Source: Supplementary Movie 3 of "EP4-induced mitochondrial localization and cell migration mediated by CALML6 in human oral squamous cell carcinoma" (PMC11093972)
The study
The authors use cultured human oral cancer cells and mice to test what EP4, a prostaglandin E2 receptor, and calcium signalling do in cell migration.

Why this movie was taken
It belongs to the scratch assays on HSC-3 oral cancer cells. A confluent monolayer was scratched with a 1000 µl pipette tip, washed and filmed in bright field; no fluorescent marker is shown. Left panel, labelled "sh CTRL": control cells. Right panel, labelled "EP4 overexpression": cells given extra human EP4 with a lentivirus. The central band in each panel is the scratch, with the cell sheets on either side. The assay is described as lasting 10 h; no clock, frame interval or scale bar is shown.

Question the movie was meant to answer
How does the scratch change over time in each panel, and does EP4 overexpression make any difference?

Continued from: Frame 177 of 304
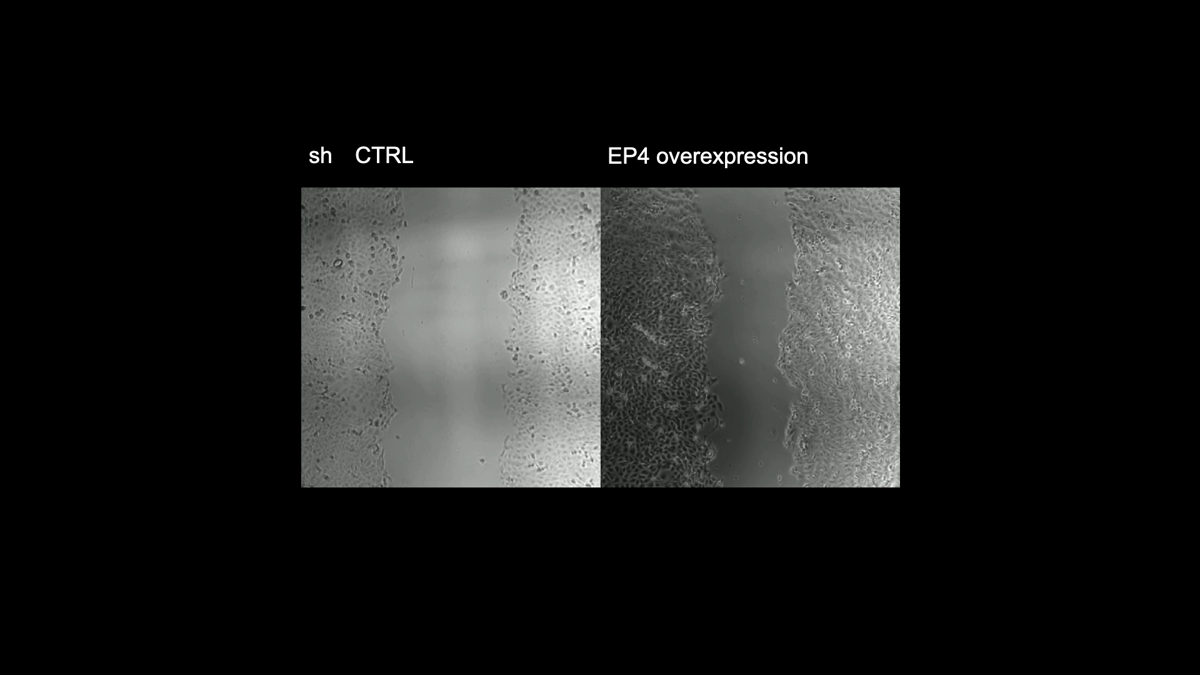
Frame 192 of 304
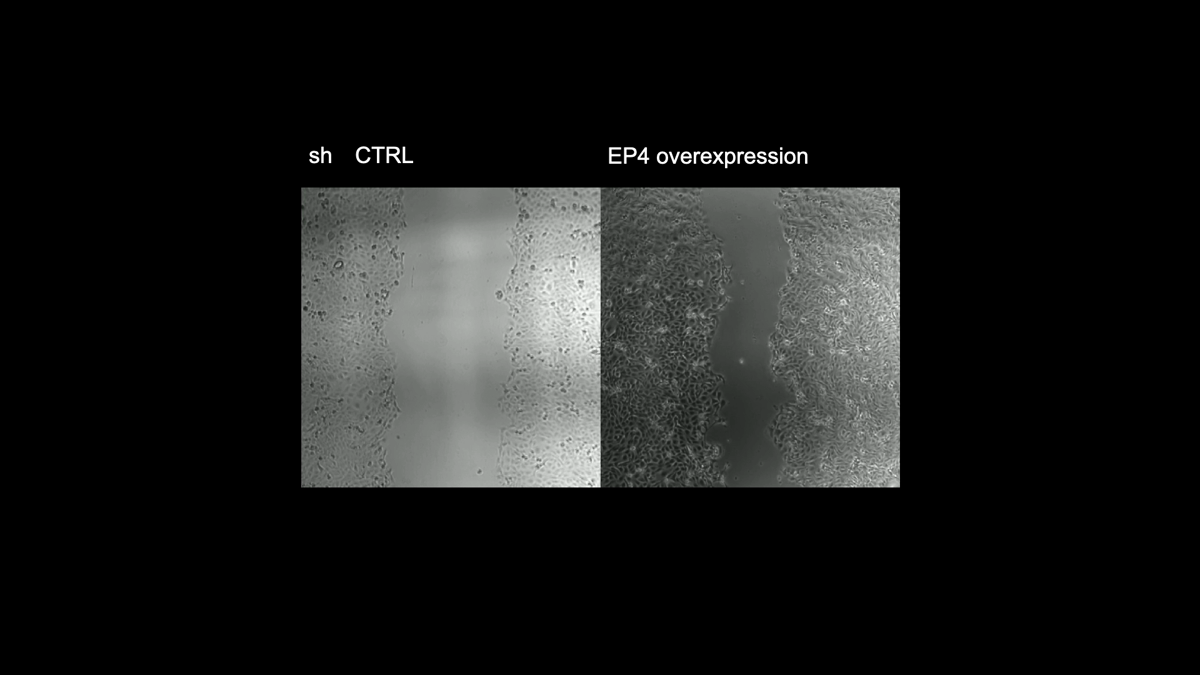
The EP4-overexpressing HSC-3 cells take another large step while the controls barely creep: the EP4 gap loses about a fifth to a quarter of its width, the control gap perhaps a twentieth. The bright body on the EP4 substrate stays put, so both sheets really advanced, by similar amounts.

The front that has been lobed for longer changes most in shape. Its lower stretch, previously a compact, thickened edge, swells into a broad lobe of separately outlined cells, while the bay between its two lobes lags. Cells piled at that edge probably flattened and gained grip, pushing and pulling together, since none breaks away. Crowding behind could also help push them. The opposite front, which had only recently begun to bulge, keeps its low hollow, with a thin, thread-like cell process still running along it.

Rounded, refractile cells reappear behind the lobed front. This weakens the earlier idea that stretching alone flattened that side. Mitotic rounding is plausible, but loose cells or a focus change could look similar, and no division is followed.

The control front still carries its dark cluster forward, so those cells are slow rather than stalled.

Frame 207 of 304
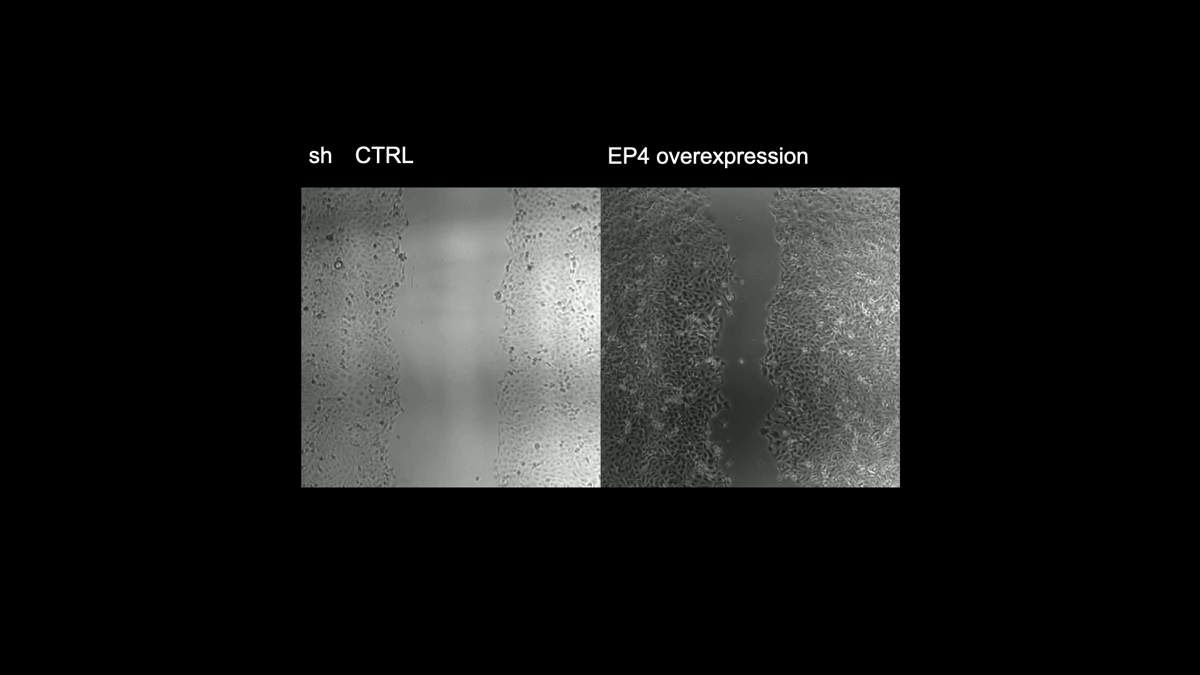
The EP4-overexpressing HSC-3 cells keep closing the wound faster. In one further step their gap loses about a quarter of its width, against perhaps a twentieth for the control gap, while bodies on the EP4 substrate stay put.

The bay that lagged between two lobes now advances most, and that front straightens. Cells lining the bay probably crawl in from its sides while tension along the curved edge pulls it forward; in another epithelial line, actin cables form at inward-curved fronts and focal adhesions at bulging ones [PMC10482382], but neither is visible here. The lobes therefore look like temporary leads rather than fixed groups of faster cells. In the lower lobe, small, pale, thinly covered or bare patches open just behind its leading cells, as if those cells pull ahead of their followers. The opposite EP4 front also gains ground but keeps its lowest hollow, so catching up is local.

Behind the straightening front, clearly outlined, often elongated cells now reach several rows deeper, which fits rows behind spreading and joining the movement, although a focus change could sharpen them too.

The control fronts creep forward, still continuous. Rounded cells again change places in both panels, with no division traceable.

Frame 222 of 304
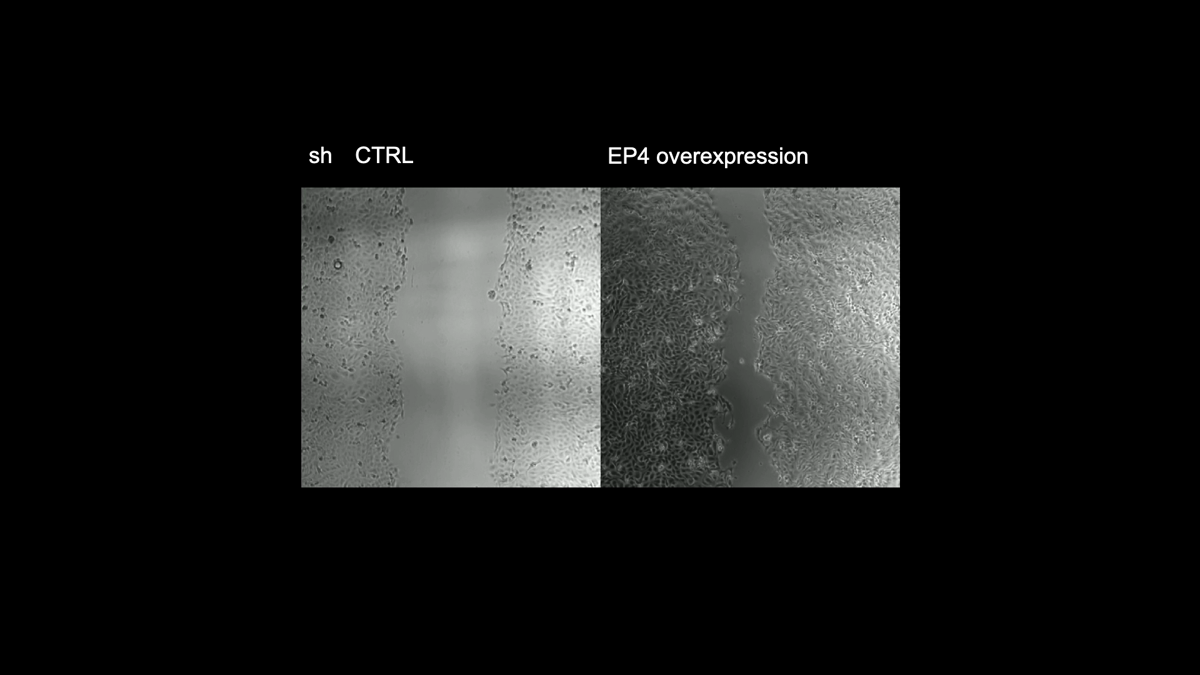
The EP4-overexpressing HSC-3 cells keep their lead, but closure is now uneven along the wound. In one further step both their fronts advance through the upper and middle stretches, where the gap loses roughly a quarter to a third of its width. The lower stretch narrows by only about a tenth to a fifth, and its upper bay hardly at all. The bright body on the substrate stays put, so the field did not shift.

At the low hollow, which was already there, a curled chain of spindly cells now reaches further out over the gap, while the cells behind it creep in. On the opposite front, the foremost cells of the lower lobe also gain ground, but a distinct bare pocket has opened behind them. Both shapes suggest that a few cells grip and pull ahead faster than their neighbours can follow, stretching the margin thin; locally poor adhesion or debris could produce the same. The front that had just straightened is uneven again, so leads and lags are local and temporary.

In that sheet the crisp cell outlines fade at once across many rows, so the earlier deeper outlining was probably focus or lighting rather than rear rows joining the movement.

The control fronts creep forward by perhaps a twentieth of their gap, carrying the dark cluster.

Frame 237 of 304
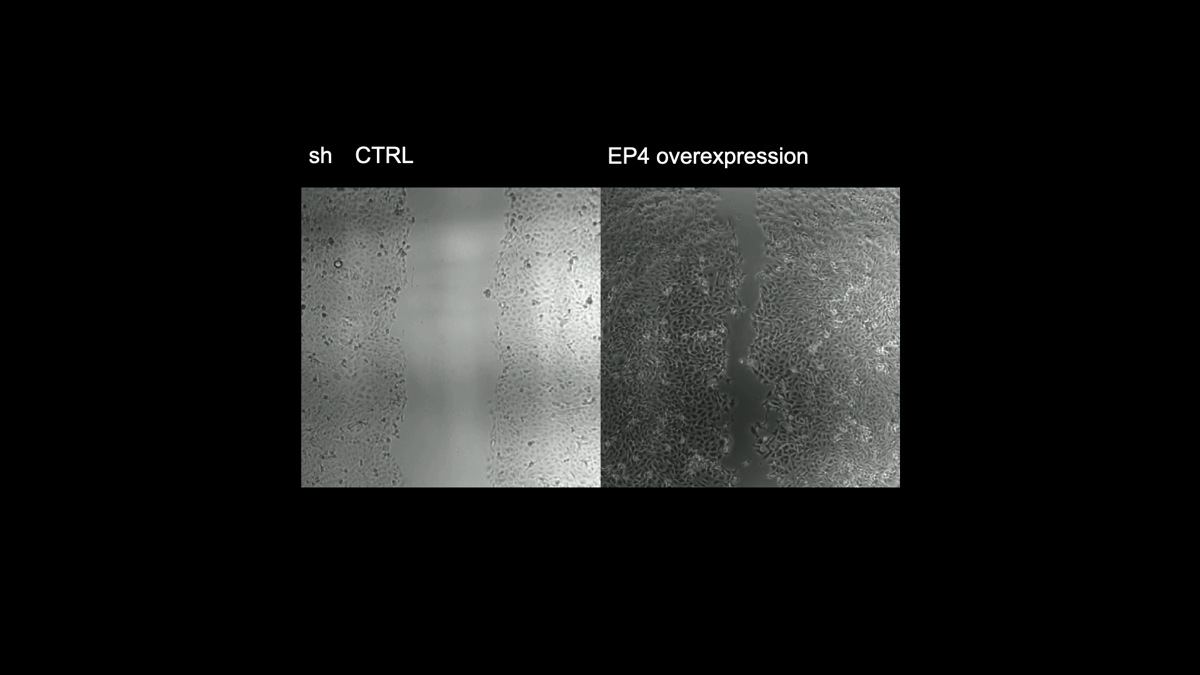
The EP4-overexpressing HSC-3 cells narrow what is left of the upper wound: both fronts advance, most rows of the gap lose a third or so of their width, and the tightest neck loses half or more. One front has now reached the bright body on the substrate. The control fronts again gain about a twentieth of their gap, carrying the dark cluster.

The lower EP4 stretch still lags, but its cells have not given up. Behind the curled, strand-like edge, cells have filled most of the hollow, so the outreaching chain was followed by its neighbours. Across the gap, the bare pocket inside the sheet persists and is somewhat larger, separated from the wound by little more than a thin strand, with stretched, spindly cells around it. Probably these cells grip at their ends while neighbours pull, so they bridge bare substrate before they can cover it; poor local adhesion would look similar.

Crisp outlines return across many rows of one EP4 sheet at once, again more likely focus or lighting than a change in the cells.

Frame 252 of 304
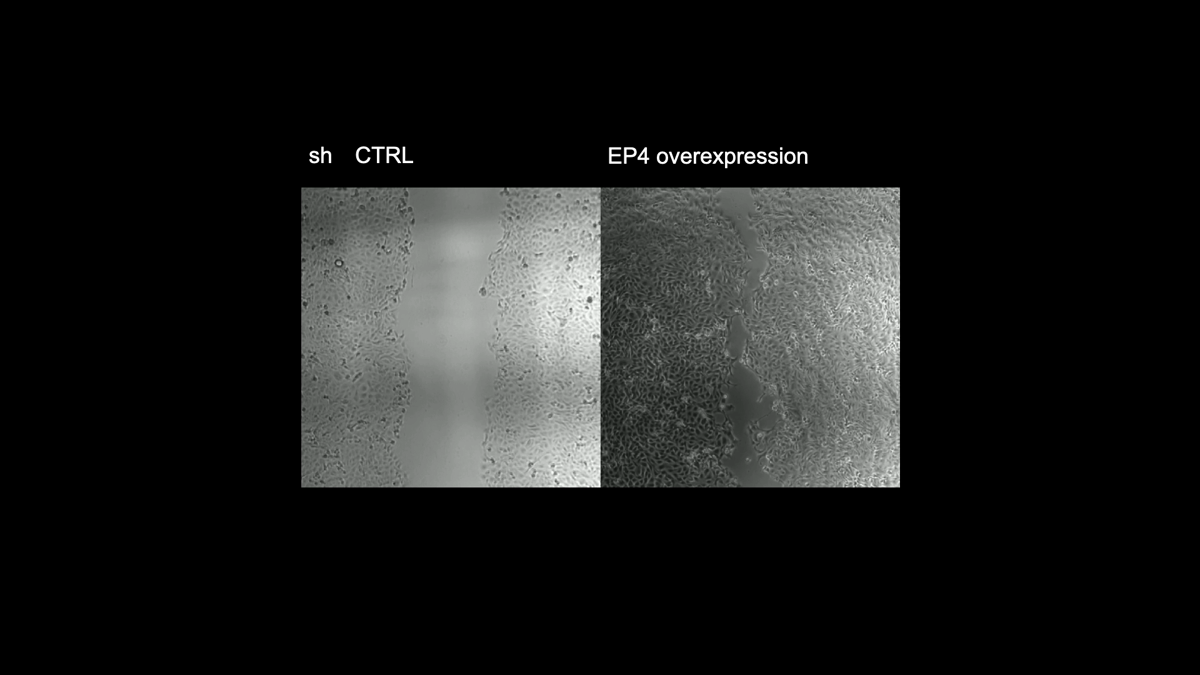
The EP4-overexpressing HSC-3 cells have begun to bring their two fronts together. They meet, or nearly meet, beside the bright body and again a little above it, cutting off a small island of bare substrate, while only a thin channel remains higher up. Where such fronts touch, epithelial cells usually stop protruding and form junctions; here no overlap is visible, but neither can junctions be resolved.

The lower stretch still lags. The thin strand that fenced off the bare pocket has largely gone, so the pocket is now an open bay crossed only by a fine remnant. Its stretched cells probably lost grip and recoiled as neighbours pulled, so bridging there failed, at least for now. The opposite margin partly fills its own hollow but keeps small bare spots.

The control fronts gain perhaps a twentieth to a tenth of their still wide gap. In one EP4 sheet outlines soften across many rows at once, probably from focus, so its missing rounded cells cannot be interpreted.

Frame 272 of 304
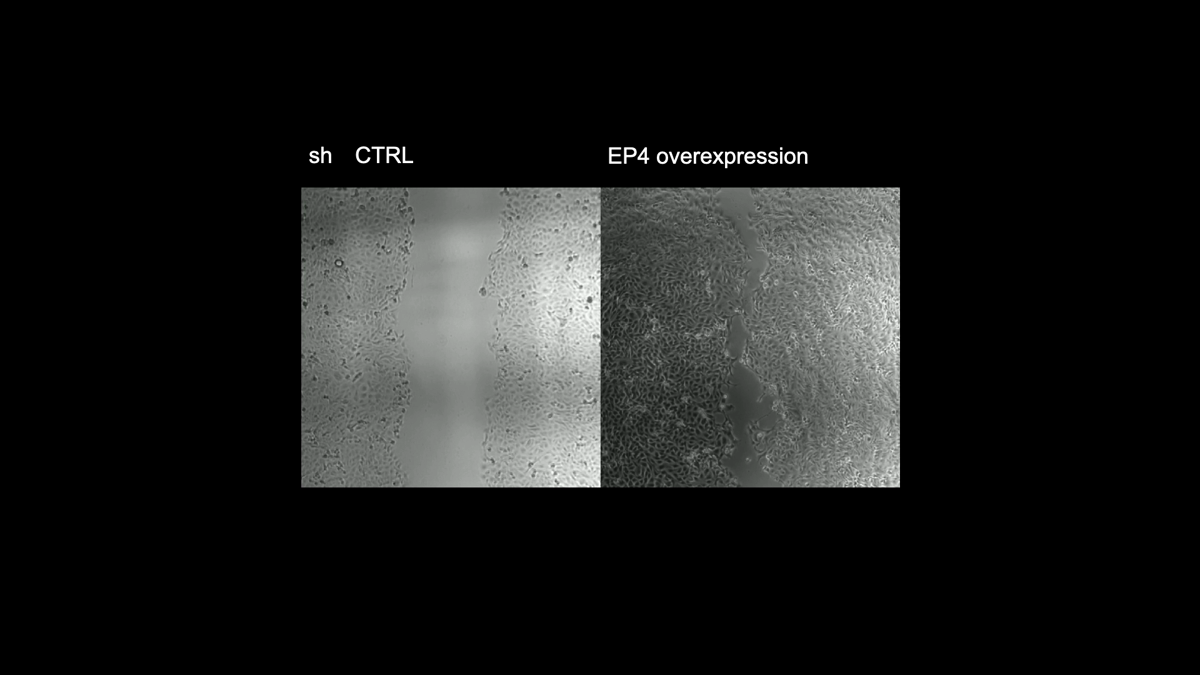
Neither HSC-3 population visibly changes: the EP4-overexpressing fronts keep the same contacts, enclosed bare island and open lower bay, and the control fronts keep their wide gap and dark cluster. Even the rounded cells and the fine remnant across the bay stay exactly in place, and no cell behind the margins shifts or divides.

Touching epithelial fronts often stop protruding, but that cannot explain this stillness, because the free margins and the control cells stop at the same moment. The pause has also outlasted the usual spacing between steps, so the movie is probably holding its last time point.

If so, the EP4 cells end with their wound nearly closed except in the lower stretch and near the top, and the control cells with about half of theirs still bare. Whether the EP4 contacts mature into junctions, or the lagging bay fills, remains unknown.

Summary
Scratching left two HSC-3 sheets facing bare substrate. In epithelia generally, margin cells respond by extending actin-driven lamellipodia, gripping and pulling linked neighbours; EP4 could strengthen this through cAMP or calcium (an EP4 agonist raises calcium in HSC-3 cells [PMC10717067]), neither visible here. Both gaps began about equally wide. The movie holds one image until frame 54, so it shows no lag; from frame 55 to 252 the sheets move in 14 nearly evenly spaced steps as continuous fronts, with no cells seen breaking away.

By frame 61 both gaps had lost just under a tenth of their width. The EP4 cells drew ahead gradually: by frame 101 their gap had lost about a quarter, against a sixth in controls; by frame 146 it was a little over half its starting width, against nearly three quarters; by frame 207, less than a quarter against three fifths. EP4 fronts met in places by frame 252, though a lower bay and the top lagged, while the controls retained about half their gap. Without a clock, only relative speeds are firm.

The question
Both scratches narrow, and the EP4-overexpressing cells close theirs faster, by nearly two to one per step: similar widths at frame 1, little difference at frame 61, a clear lead by frames 101 to 207, and contact between fronts by frame 252 while the control wound remains about half open.

The movie answers how the scratch changes clearly, but whether EP4 is responsible only partly. It shows one field per condition, and equal sampling of the panels is assumed. The control is labelled as an shRNA control, perhaps not a matched overexpression vector. Two companion films point the same way: HSC-3 control scratches stay about half open, while those given an EP4 agonist close almost completely. Migration, spreading and division cannot be separated here, although in another study extra EP4 left HSC-3 proliferation unchanged over 24 h and made the cells more adhesive [PMC12859506].

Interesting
1. The EP4 lead is not a late burst. It accumulates almost from the first steps, each removing about a fifteenth of the starting gap, against about a twenty-seventh in controls. That fits a steady difference in protrusion or grip better than a signal that builds up late. The steady lead is fairly sure, its cause a guess. Replicate timed movies with a matched vector, an EP4 antagonist, a COX-2 inhibitor or added prostaglandin E2 would test it.

2. EP4 fronts form lobes and bays, and a lagging bay later catches up (frames 146–207), whereas in the lower stretch leading cells pull away from their followers, opening a bare pocket (frames 207–222) whose bridging strand then gives way (frames 237–252). HSC-3 controls in a companion film also form lobes, so these need not depend on extra EP4. Temporary cooperation between margin cells, or uneven adhesion, could explain them. The shapes are clear, the mechanism unsure. Traction-force imaging with labelled actin and paxillin, on uniformly coated substrate, could separate them.

3. EP4 sheets cover much new ground yet stay largely continuous, while rounded cells come and go. Spreading, inflow from outside the field, or division could supply the cover. Confidence is low, because focus changes. Nuclear tracking, cell-area measurement, a death marker and blocked proliferation would tell.

